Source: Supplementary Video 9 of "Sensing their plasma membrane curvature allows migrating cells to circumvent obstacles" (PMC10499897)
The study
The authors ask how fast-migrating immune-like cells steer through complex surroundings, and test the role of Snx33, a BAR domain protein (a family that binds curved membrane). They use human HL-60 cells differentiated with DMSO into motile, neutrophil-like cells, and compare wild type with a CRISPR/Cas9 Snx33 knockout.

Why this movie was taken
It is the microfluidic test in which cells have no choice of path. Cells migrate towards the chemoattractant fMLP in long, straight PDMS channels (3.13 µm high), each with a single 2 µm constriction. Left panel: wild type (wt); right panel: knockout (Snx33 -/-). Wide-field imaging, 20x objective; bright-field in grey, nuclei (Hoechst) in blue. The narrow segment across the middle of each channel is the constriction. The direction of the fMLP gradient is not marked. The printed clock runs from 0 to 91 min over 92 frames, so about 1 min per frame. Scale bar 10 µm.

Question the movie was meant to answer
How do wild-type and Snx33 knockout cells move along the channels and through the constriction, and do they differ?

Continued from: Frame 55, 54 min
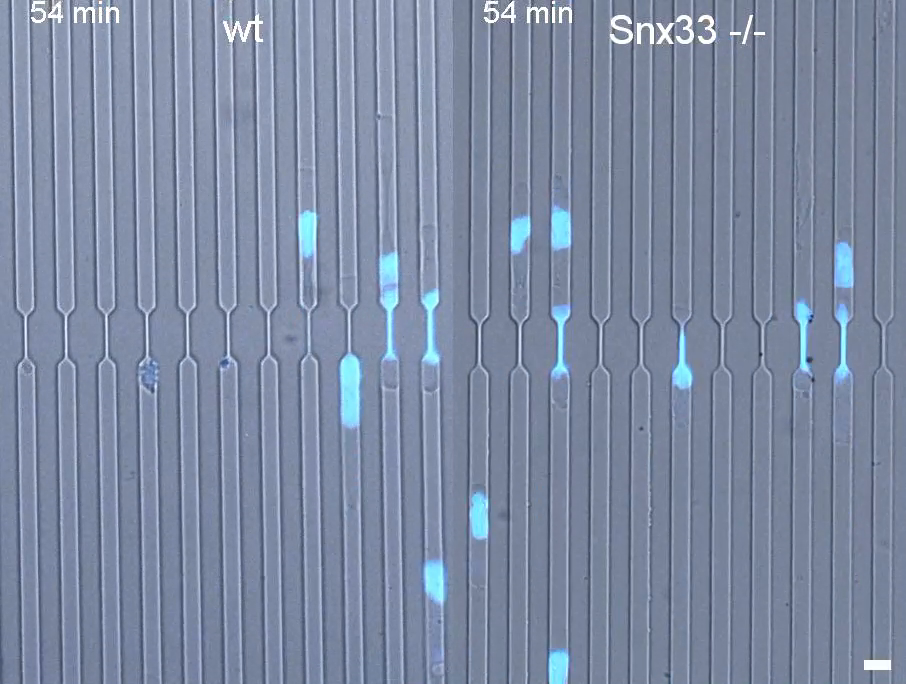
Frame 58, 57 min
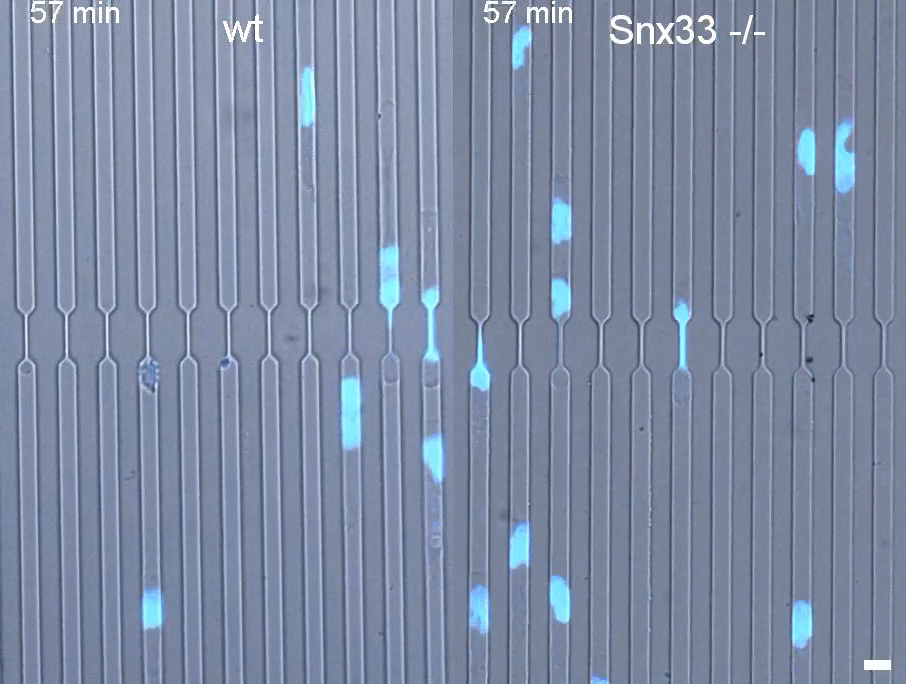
Snx33-knockout nuclei again finish crossing while the wild type shows both late release and retreat. All three knockout dumbbells seen at 54 min clear by 57 min, including the one that reached its entrance at 44 min. Two are free within a minute. One of these is the trailing half of the long nucleus that split in the neck; beyond the exit it rejoins its leading half, and the two travel as one notched body inside what looks like a single cell. That long nucleus needed only about 4 min in the neck, so length alone does not make passage slow. The third clears although its neighbour just ahead has barely moved, so crowding may slow transit but does not by itself prevent it. A fourth moves its lower bulk into a strand and upper lobe, and a newcomer pushes a strand in within a minute of reaching the entrance.

The long wild-type nucleus has nearly cleared, leaving only a short tail after about 30 min, while its neighbour still spans its neck with little bulk left below. Another wild-type nucleus, blunt at the entrance, slips back about 7 µm by 56 min, probably because its front fails to hold traction. Free cells overlap in speed (wild type about 10–21, most knockouts 17–29 µm per minute), so the main contrast is still at the neck.

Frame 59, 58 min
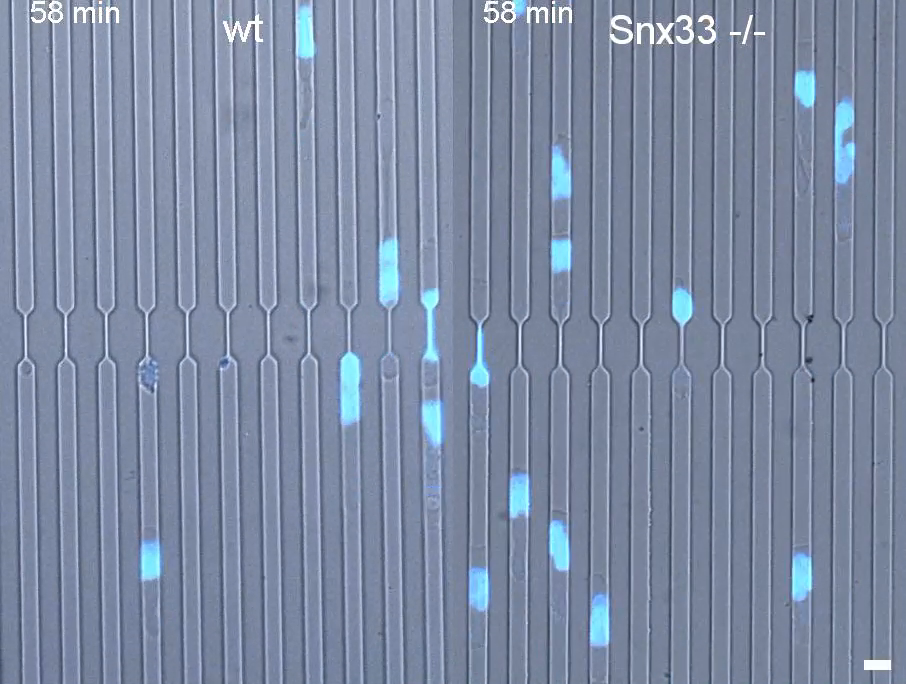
The neck now releases one nucleus of each genotype, and clearing the nucleus proves not to be the same as freeing the whole cell. The long wild-type nucleus draws its last tail out after about 30 min, yet its rear cytoplasm still sits below the entrance, so uropod retraction lags. It emerges as one plug crossed by faint darker bands within a single cell outline, which leaves a lobed nucleus or two pressed-together nuclei equally possible. A Snx33-knockout nucleus changes from strand plus upper lobe to a compact plug in this minute, also with its rear trailing. The knockout that cleared earlier has now pulled its rear through and advances about 16 µm per minute, probably by actomyosin contraction.

The wild-type nucleus that slipped back returns about 9 µm to its entrance, so its lapse in traction was reversible. The long-held wild-type dumbbell does not change within this minute, even as a follower closes in behind it. The newly engaged knockout fills its neck strand further. Free cells still overlap in speed (wild type about 14–24, most knockouts 15–23 µm per minute).

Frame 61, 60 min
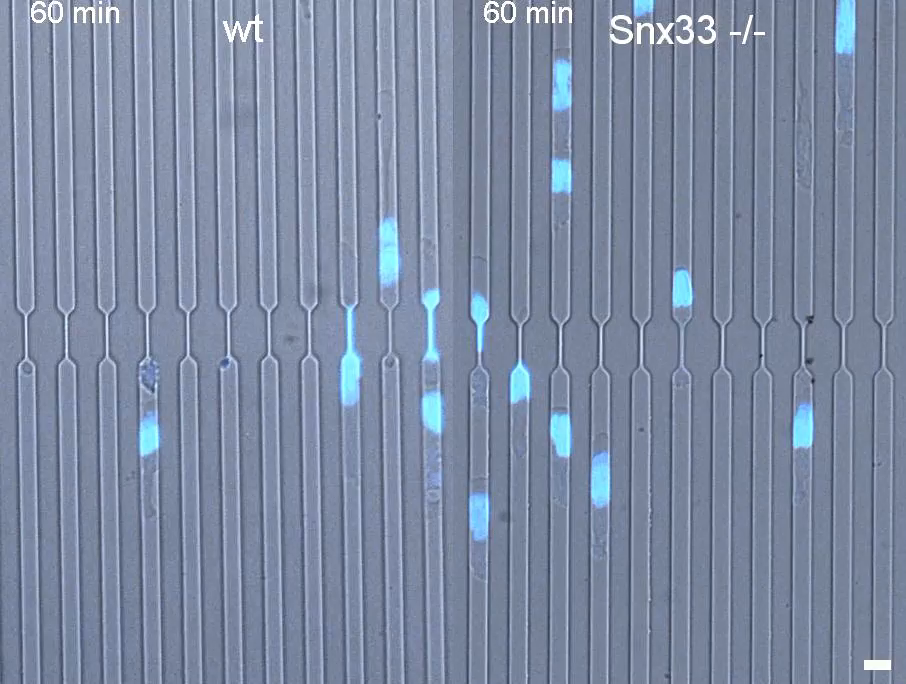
Both genotypes now load nuclei at a similar rate, but the Snx33-knockout nucleus goes further. Its strand reaches the exit by 59 min; a minute later the lower bulk has emptied, leaving an upper lobe with a tail in the neck. The wild-type nucleus that had slipped back sends a strand halfway in, then along the full neck, while its cell front extends well past the exit. Its grip has recovered, although its bulk remains below.

Both cells that cleared at 58 min advance only about 3 µm per minute. The knockout's rear still trails below its neck, so uropod retraction probably limits it; something similar may slow the wild-type cell. The stalled wild-type nucleus does not yield as its follower edges about 4 µm closer.

Approaching wild-type and knockout cells overlap in speed (about 20–27 and 10–33 µm per minute), and one knockout nucleus has just reached its entrance. Another appears at the upper end of an empty knockout channel, so at least one cell apparently moves against the prevailing direction.

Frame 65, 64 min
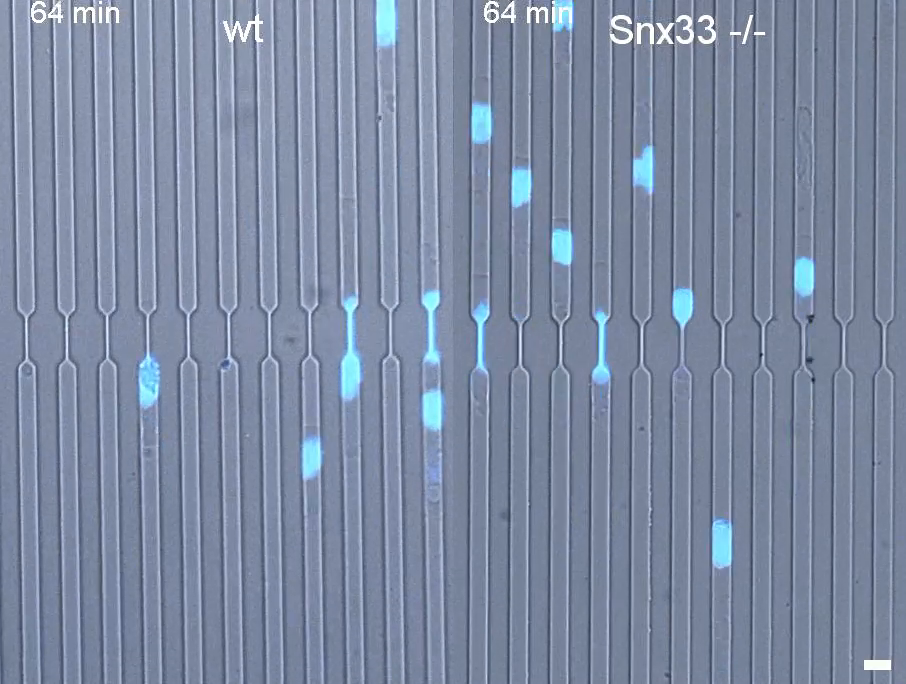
Snx33-knockout cells go through another rapid burst of squeezing. Four nuclei clear by 64 min, three of them going from blunt at or short of the entrance to a plug beyond the exit within about 4 min. Each passes through the same strand, upper-lobe and plug stages without an extended pause. Two more, at the entrance only around 62 min, now have strands through the neck, one already with its lower bulk nearly emptied.

The wild-type nucleus spanning its neck at 60 min adds only a small upper lobe, and the stalled dumbbell is unchanged. Another wild-type cell creeps up to granular material at its entrance, which probably obstructs it. The previously released wild-type cell accelerates from about 7 to 30 µm per minute, showing that its motor machinery is intact.

Clearing can partly reverse: the knockout nucleus that cleared at 58 min slips back about 6 µm to its exit, probably because its unretracted rear holds it. Another knockout cell clearly descends, at about 10–25 µm per minute, so polarity is not uniform.

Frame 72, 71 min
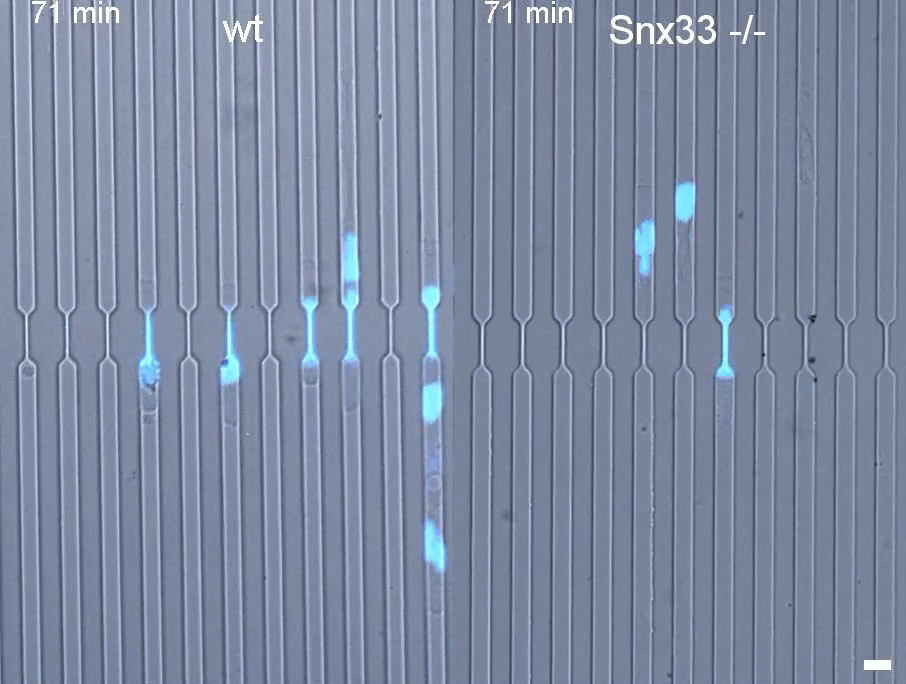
Wild-type cells are now loading necks without releasing nuclei: five are engaged at 71 min and none has cleared since 64 min. The long nucleus spanning its neck since 60 min passes as two bodies: one stands clear above the exit from 66 min, and by 71 min the lower bulk is nearly gone and the second is forming behind it, so it too is probably lobed or paired. A cell arriving around 65 min is a dumbbell six minutes later. Another approaches at about 33 µm per minute, then brakes and threads a strand in, so fast propulsion does not guarantee fast squeezing. The cell at the granular material also spans its neck, so that material was not a complete block. The nucleus held since 0 min empties its lower bulk by about 67 min, leaving an upper lobe whose tail still fills the neck.

Both Snx33-knockout nuclei engaged at 64 min clear within two minutes, and the one that had slipped back finally frees its rear and advances at about 18 µm per minute. One newcomer is still a dumbbell after at least three minutes.

The descending knockout cell stops at the neck by 67 min and reverses, rising about 20 µm between 70 and 71 min. It probably repolarises toward fMLP, perhaps helped by resistance at the neck, so gradient sensing may survive without Snx33.

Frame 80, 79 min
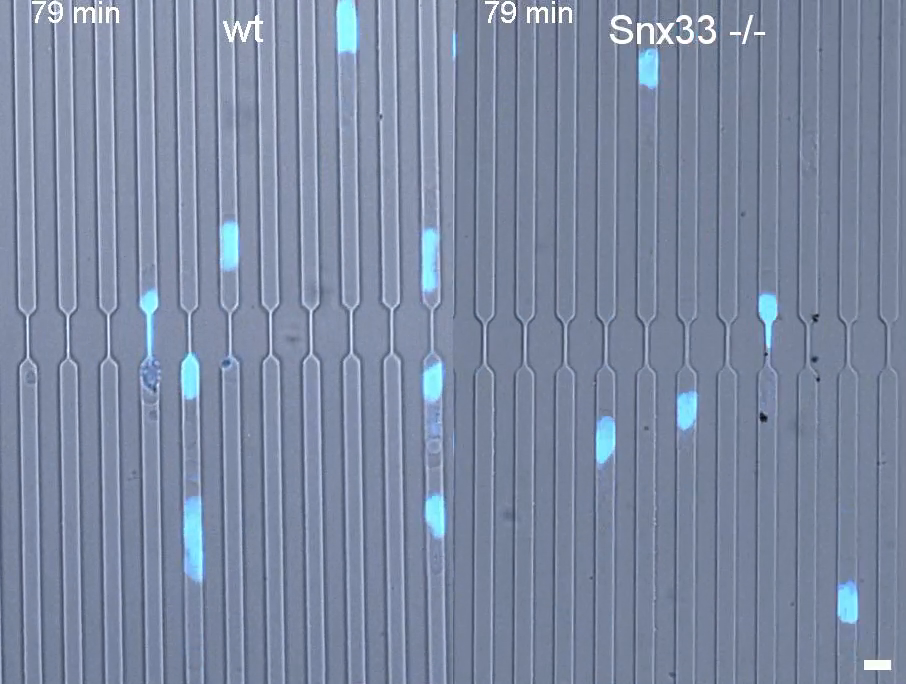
Wild-type cells now finish their slow squeezes together: four of the five engaged nuclei clear by 79 min, and the fifth has become an upper lobe with a tail, leaving the granular material behind. The longest-held nucleus, in its neck since the movie began, pulls its tail out between 75 and 76 min, after at least 75 min. Because its lower bulk had already drained over the preceding half hour, the last step probably came when little nucleus was left to resist. Its follower then reaches the entrance. The long nucleus emerges by 73 min as two bodies end to end. One freed wild-type cell travels at about 30–40 µm per minute, so its motor machinery is unimpaired.

Snx33-knockout nuclei still transit quickly. One enters by 75 min, is a dumbbell at 76 and lies well beyond the exit by 77; another goes from short of the neck to an upper lobe with a tail in about 3 min. A third approaches at only about 2–13 µm per minute, so speed varies among knockouts too.

A new wild-type nucleus appears to withdraw its strand after 78 min, probably by elastic recoil. The hindmost cell in the queue slides back about 35 µm, then recovers. The reversed knockout keeps rising, supporting genuine repolarisation.

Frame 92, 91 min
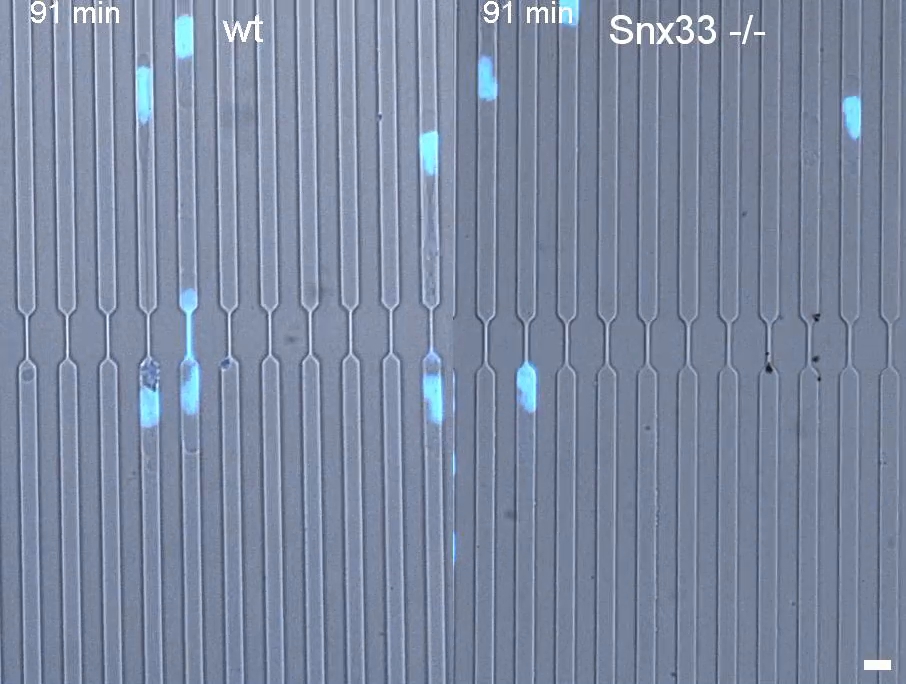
Both genotypes finish the movie still crawling and squeezing, and the Snx33-knockout cells again pass the neck faster. Five knockout nuclei clear; two go from short of the neck to beyond the exit within about 4 min, and a later one within about 2.

Three wild-type nuclei clear. The one that had recoiled re-enters and is through by 85 min, so its withdrawal was temporary. The queued follower stays blunt until 81 min, then clears by 87. Another wild-type nucleus, about 45 µm long as it spans the neck and probably paired, is a dumbbell with most of its mass below.

Freed cells of both genotypes overlap in speed: most knockouts make about 15–33 µm per minute and most wild types 10–23, with one wild type reaching 30–37. The hindmost wild-type cell slides back about 55 µm, then climbs to the entrance, and a freed wild-type cell drops back nearly 20 µm in the last minute, so grip or polarity still lapses. Two knockouts come in from the upper end; one is clearly descending.

Overall, Snx33 is dispensable for propulsion and nuclear squeezing. Wild-type nuclei spent a median of about 7 min in the neck (11 measured transits) against about 3 min for about 50 knockout transits. Losing Snx33 may ease passage, through altered protrusion, contractility or nuclear properties, though device differences, crowding and one field per genotype limit this.

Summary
Neutrophil-like HL-60 cells crawl by front actin polymerisation and rear actomyosin contraction, polarised by fMLP. Here most cells of both genotypes climbed toward the upper side, probably the fMLP source. At the neck, the cytoplasmic front led. The nucleus sent in a strand, formed lobes on both sides, then drained upward and re-expanded, and the rear sometimes retracted later.

About 50 Snx33-knockout nuclei cleared, half of them within 2–4 min in the neck, with bursts around 20–22, 30–42 and 60–64 min. The slowest included one that waited at its entrance from 44 min, entered at 48 and cleared by 57. Thirteen wild-type nuclei cleared. Eleven were seen both entering and leaving, in 4 to 30 min. One dumbbell present at 0 min held its neck until 75 min. It barely changed for about 36 min, drained its lower bulk slowly until about 67 min, and pulled out its tail at 75–76 min. Several long nuclei, probably lobed or paired within one cell, took about 14 and 30 min in wild type and about 4 min in a knockout.

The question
The movie answers this partly. Knockout cells clearly propel themselves, deform their nuclei and pass the constriction (22, 30 and 60 min), so Snx33 is not required for any of these. Approach speeds below the neck match, with medians of about 21 µm per minute in wild type and 22 in the knockout.

In these two fields, knockout nuclei spent less time in the neck: median about 3 min against 7. This is a shift of the whole distribution rather than the work of a few stalls; even the quickest wild-type transit measured took 4 min, and leaving out the two long wild-type nuclei does not change the median. The ranges still overlap (wild type 44–50 min, slow knockouts 48–57 min). Because there is one field per genotype, with shared channels, queues and debris at some wild-type entrances, a genotype effect is not established. The necks look equally wide, but a small device difference would be below the resolution here. Dwell times from independent devices, with nuclear size measured, are needed.

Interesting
1. Nuclei drain slowly, then finish quickly. The wild-type nucleus held for at least 75 min and the one held from 15 to 30 min both lost most of their lower bulk before the last part left within about a minute. Resistance may fall as less nucleus remains, or contractile force may rise. The time course is clear, the cause unknown. In dendritic cells, myosin II activity matters selectively under strong confinement [PMC6474329]. Myosin and F-actin imaging, mild ROCK inhibition and altered lamin levels could test it.

2. Neighbours may impede squeezing: at 30 min a knockout nucleus withdrew as the cell ahead slid back, and it cleared after that cell advanced. Blocked front extension and nuclear recoil could explain this. I am moderately confident, because another nucleus cleared despite a nearly stationary neighbour. Sparse versus dense loading, or an inert plug beyond the exit, would test it.

3. A knockout cell descending at 64 min stopped just above the neck by 67 min and was rising by 71 min. It may have repolarised toward fMLP or responded to resistance at the neck. In straight channels, the rear of strongly polarised HL-60 cells resists new receptor input [PMC8595366], so stalling may first have weakened its polarity. The reversal is clear, but it is one cell. Uniform or reversed fMLP, channels without necks and a front-polarity reporter would separate these, in both genotypes.

